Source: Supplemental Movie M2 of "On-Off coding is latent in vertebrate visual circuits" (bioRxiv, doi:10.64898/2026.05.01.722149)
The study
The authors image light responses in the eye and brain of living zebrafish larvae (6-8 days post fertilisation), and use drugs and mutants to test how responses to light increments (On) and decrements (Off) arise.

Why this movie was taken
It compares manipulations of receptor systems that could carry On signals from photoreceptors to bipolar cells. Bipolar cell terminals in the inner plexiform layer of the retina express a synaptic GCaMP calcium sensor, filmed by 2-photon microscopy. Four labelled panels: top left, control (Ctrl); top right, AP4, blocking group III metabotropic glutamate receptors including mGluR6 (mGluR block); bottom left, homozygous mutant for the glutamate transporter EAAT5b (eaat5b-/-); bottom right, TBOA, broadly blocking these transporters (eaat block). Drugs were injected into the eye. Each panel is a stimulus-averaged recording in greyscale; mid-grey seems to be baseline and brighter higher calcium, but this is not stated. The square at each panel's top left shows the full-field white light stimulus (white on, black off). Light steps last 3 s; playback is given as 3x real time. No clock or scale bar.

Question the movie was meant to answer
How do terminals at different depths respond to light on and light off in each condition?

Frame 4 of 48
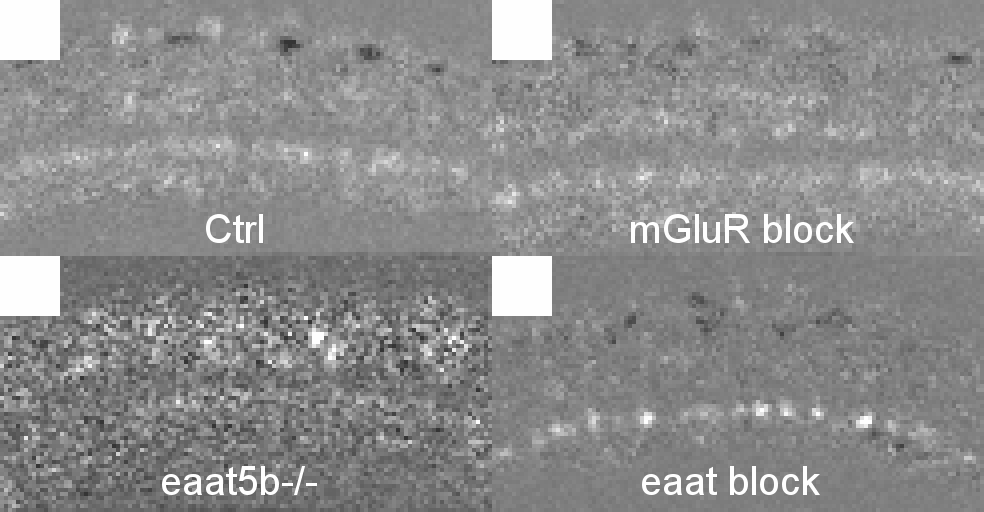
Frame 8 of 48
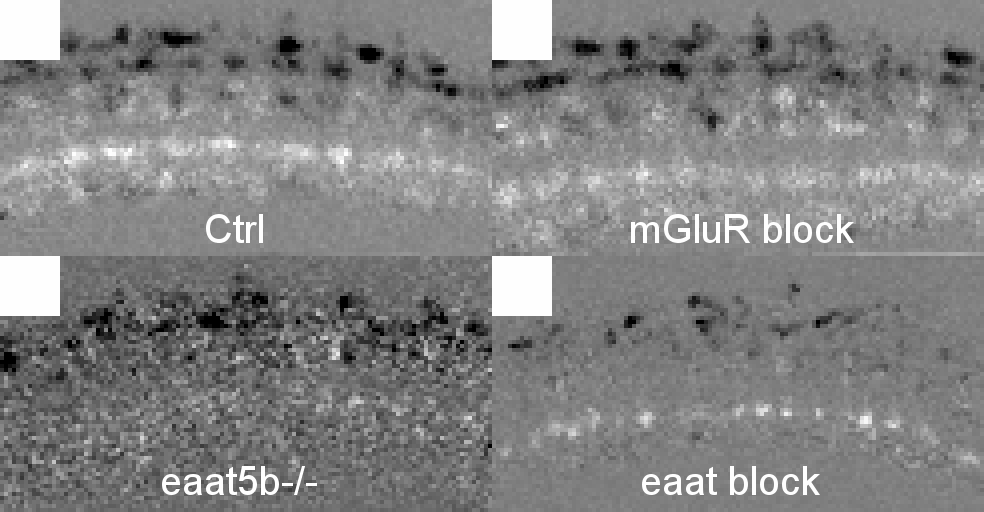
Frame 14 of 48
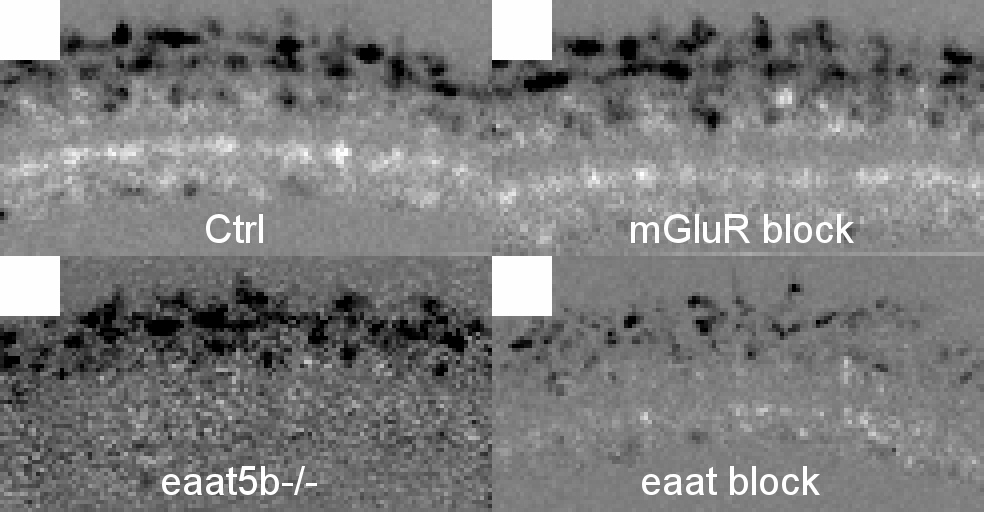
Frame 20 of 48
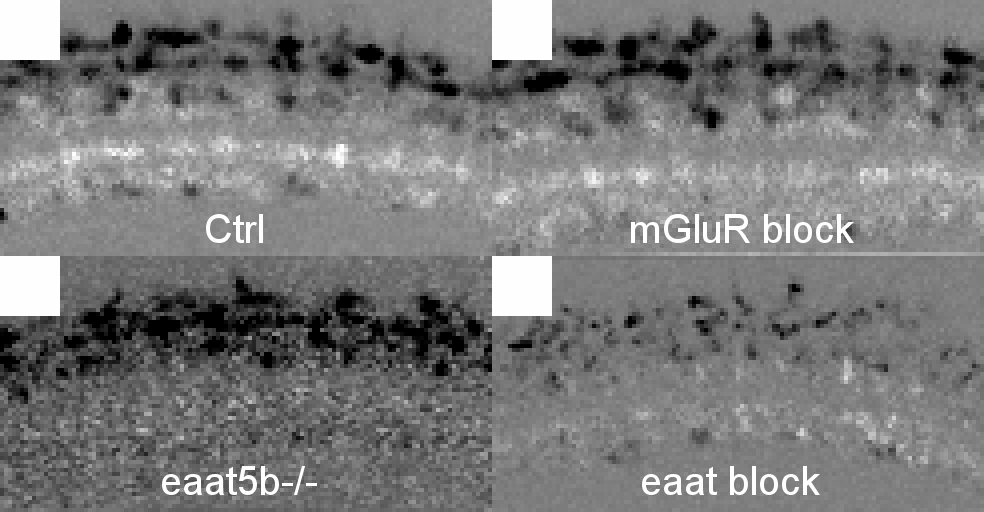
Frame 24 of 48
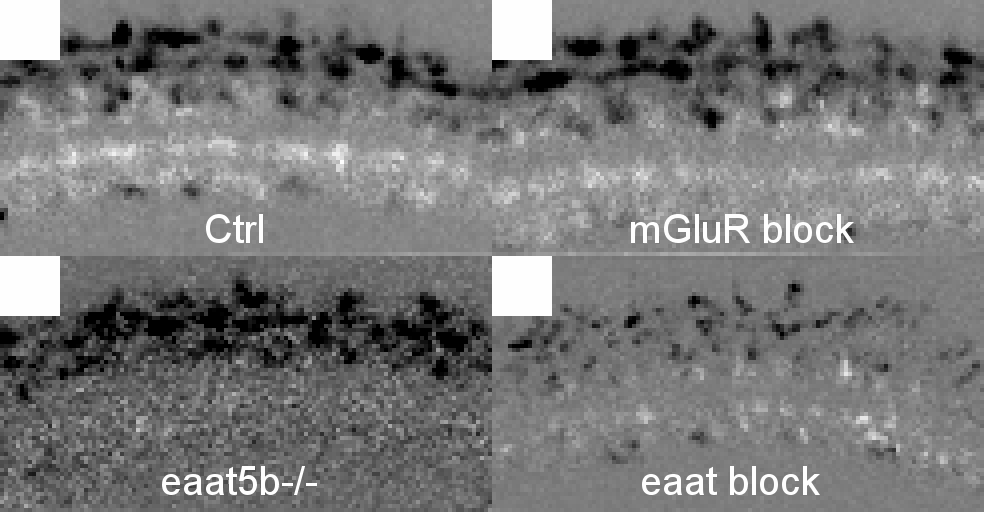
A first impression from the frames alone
TBOA responses of both polarities are quick and partly transient. Seen: one deep row of discrete boutons is bright by frame 3, when control is still close to grey. It peaks around frames 4-6 and then loses much of its elevation. Sparse outer Off terminals darken by frames 4-5. They cross above baseline by frame 27, while control Off terminals are still mostly at or below it, and then fade. Inference: the surviving drive may be a fast pathway common to both polarities, or TBOA may turn sustained responses into transient ones through lingering glutamate, receptor desensitisation or amacrine feedback. The background frames TBOA as a test of On transmission, so the matching change in Off kinetics is unexplained.

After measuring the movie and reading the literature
Transporter block: earlier, fading Off responses in one field
In the one TBOA-treated retina field shown, Off bipolar terminals respond about a tenth of a second earlier than in the control panel and 33 of 60 then fade, as do 9 of 12 On terminals in one row, but On onset is not consistently faster and only the Off lead can be seen in the paper's six-fish plot.

Two tests would decide this and cannot be run: the same terminals before and after TBOA, and fade ratios across fish. What follows is one field from one fish.

When light goes off, Off bipolar terminals raise their calcium and normally hold it. In the TBOA field they rise sooner and many let go. Across the whole Off layer, half-rise is 181 ms against 268 in control, 241 with AP4 and 289 in eaat5b mutants. Among single terminals, 33 of 60 fade, against 1 of 25 amplitude-matched control, 5 of 26 AP4 and 9 of 51 mutant terminals. Two results cut against this: the per-terminal lead over AP4 is marginal (p=0.06), and 10 of 30 drug-free terminals in Movie M1 fade as well.

The On half of the claim is weaker. The main On row fades in 9 of 12 terminals, but only 2 of 9 shallower terminals do and 6 of 9 rise; amplitude-matched medians do not differ significantly from control (p=0.08). Onset is no faster per terminal (162, control 157, AP4 142 ms). The band mean is faster than control (140 against 177) but not than AP4 (120). The row looks early at frame 3 largely because it starts nearer grey. A single fast pathway for both polarities is therefore poorly supported.

A shifted stimulus marker would advance every transition, and does not fit. Clipping is negligible. A faster indicator is unlikely: the TBOA figure is labelled GCaMP7b, and Off decay is as slow as in the control panel.

Figure S3B pools six fish. Read by eye, the Off-rise line lies roughly 200-240 ms after light-off under TBOA and 340-370 before it. No extra fade is obvious. The Off lead thus has some support beyond the movie; the fade may belong to this fish. The paper plots the lead without comment and attributes TBOA's differences to off-target or network effects.

The cause is untested. The mutant field lacks the Off change, which suggests something beyond EAAT5b, though that panel also shows an unresolved fading On signal. Blocking inhibition makes both polarities transient in M1, so weakened amacrine feedback is a live rival. The nearest paper opened shows that eaat5b loss speeds the On ERG; EAAT2a loss slows it. A paper on EAAT2 and bipolar light-offset responses could not be opened, so novelty is provisional.

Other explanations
Overlapping, so they need not sum to one.
(1) Fish, eye-region or preparation difference: about 0.4, more for the fade. For: one unpaired field; M1 control is fast and 10/30 fade without drug. Against: S3B control-to-TBOA shift.
(2) Faster indicator in the TBOA panel: about 0.07. S3A is labelled syGCaMP7b and Off deactivation is slow (617 ms; M2 control 559, M1 control 145). The movie itself names no indicator.
(3) Survivor bias, TBOA sparing natively transient types: about 0.2. For: S3F shows lost outer Off and many lost On. Against, for Off: 1/25 amplitude-matched control terminals fades. More plausible for the On row.
(4) TBOA weakens amacrine inhibition: about 0.2. For: inhibition block makes both polarities transient. Against: S3D-F shows no widespread On-Off conversion. Untested.
(5) One fast pathway shared by both polarities: below 0.1. On onset is not consistently faster, and 6/9 shallower On terminals rise. The band-mean On lead over control is the one measurement for it.
(6) Frame offset, clipping or scaling: below 0.05.

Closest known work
Nearest opened: PMC11288666 (passages). Zebrafish eaat5b mutants start the ERG On response earlier, eaat7 mutants later. Same: losing EAATs changes response timing. Differs: ERG On b-wave in mutants. Left as new: earlier and fading Off calcium responses at bipolar terminals under TBOA, in one field.
PMC5467398 (passages): EAAT2a depletion slows and shrinks the larval b-wave; EAAT2b leaves timing unchanged.
PMC12648573 (passages): eaat2b knockout impairs ERG kinetics and flicker.
PMC12585175 (passages): eaat5b/eaat7 knockouts by wavelength; no TBOA terminal kinetics found.
PMC9121915 (passages): TBOA enhances, especially the sustained part, and slows mouse rod-bipolar transmission, opposite in direction.
PMC8134652 (passages): EAAT5 gives slow sustained feedback at bipolar terminals.
Not opened: PMC3000584 (Rowan 2010, EAAT2 and the light-offset response in bipolar cells; unavailable), title only and the most likely prior report; Gaal 1998, citation only; PMC8670604, search abstract only.

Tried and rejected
Global frame offset: rejected, deactivation is not advanced. Clipping: at most 0.3% in these two panels. Low-amplitude bias: Off effect survives matching and unselected bands; the On fade does not reach significance after matching (p=0.08). Faster indicator: disfavoured. 'On onset is faster': not consistent; per-terminal no, band mean yes against control but no against AP4. The eaat5b panel also gives a fading On signal (band late/early 0.28, amplitude 24); this could be a residual transient On response or baseline drift, was not resolved, and means an On fade is not unique to TBOA.

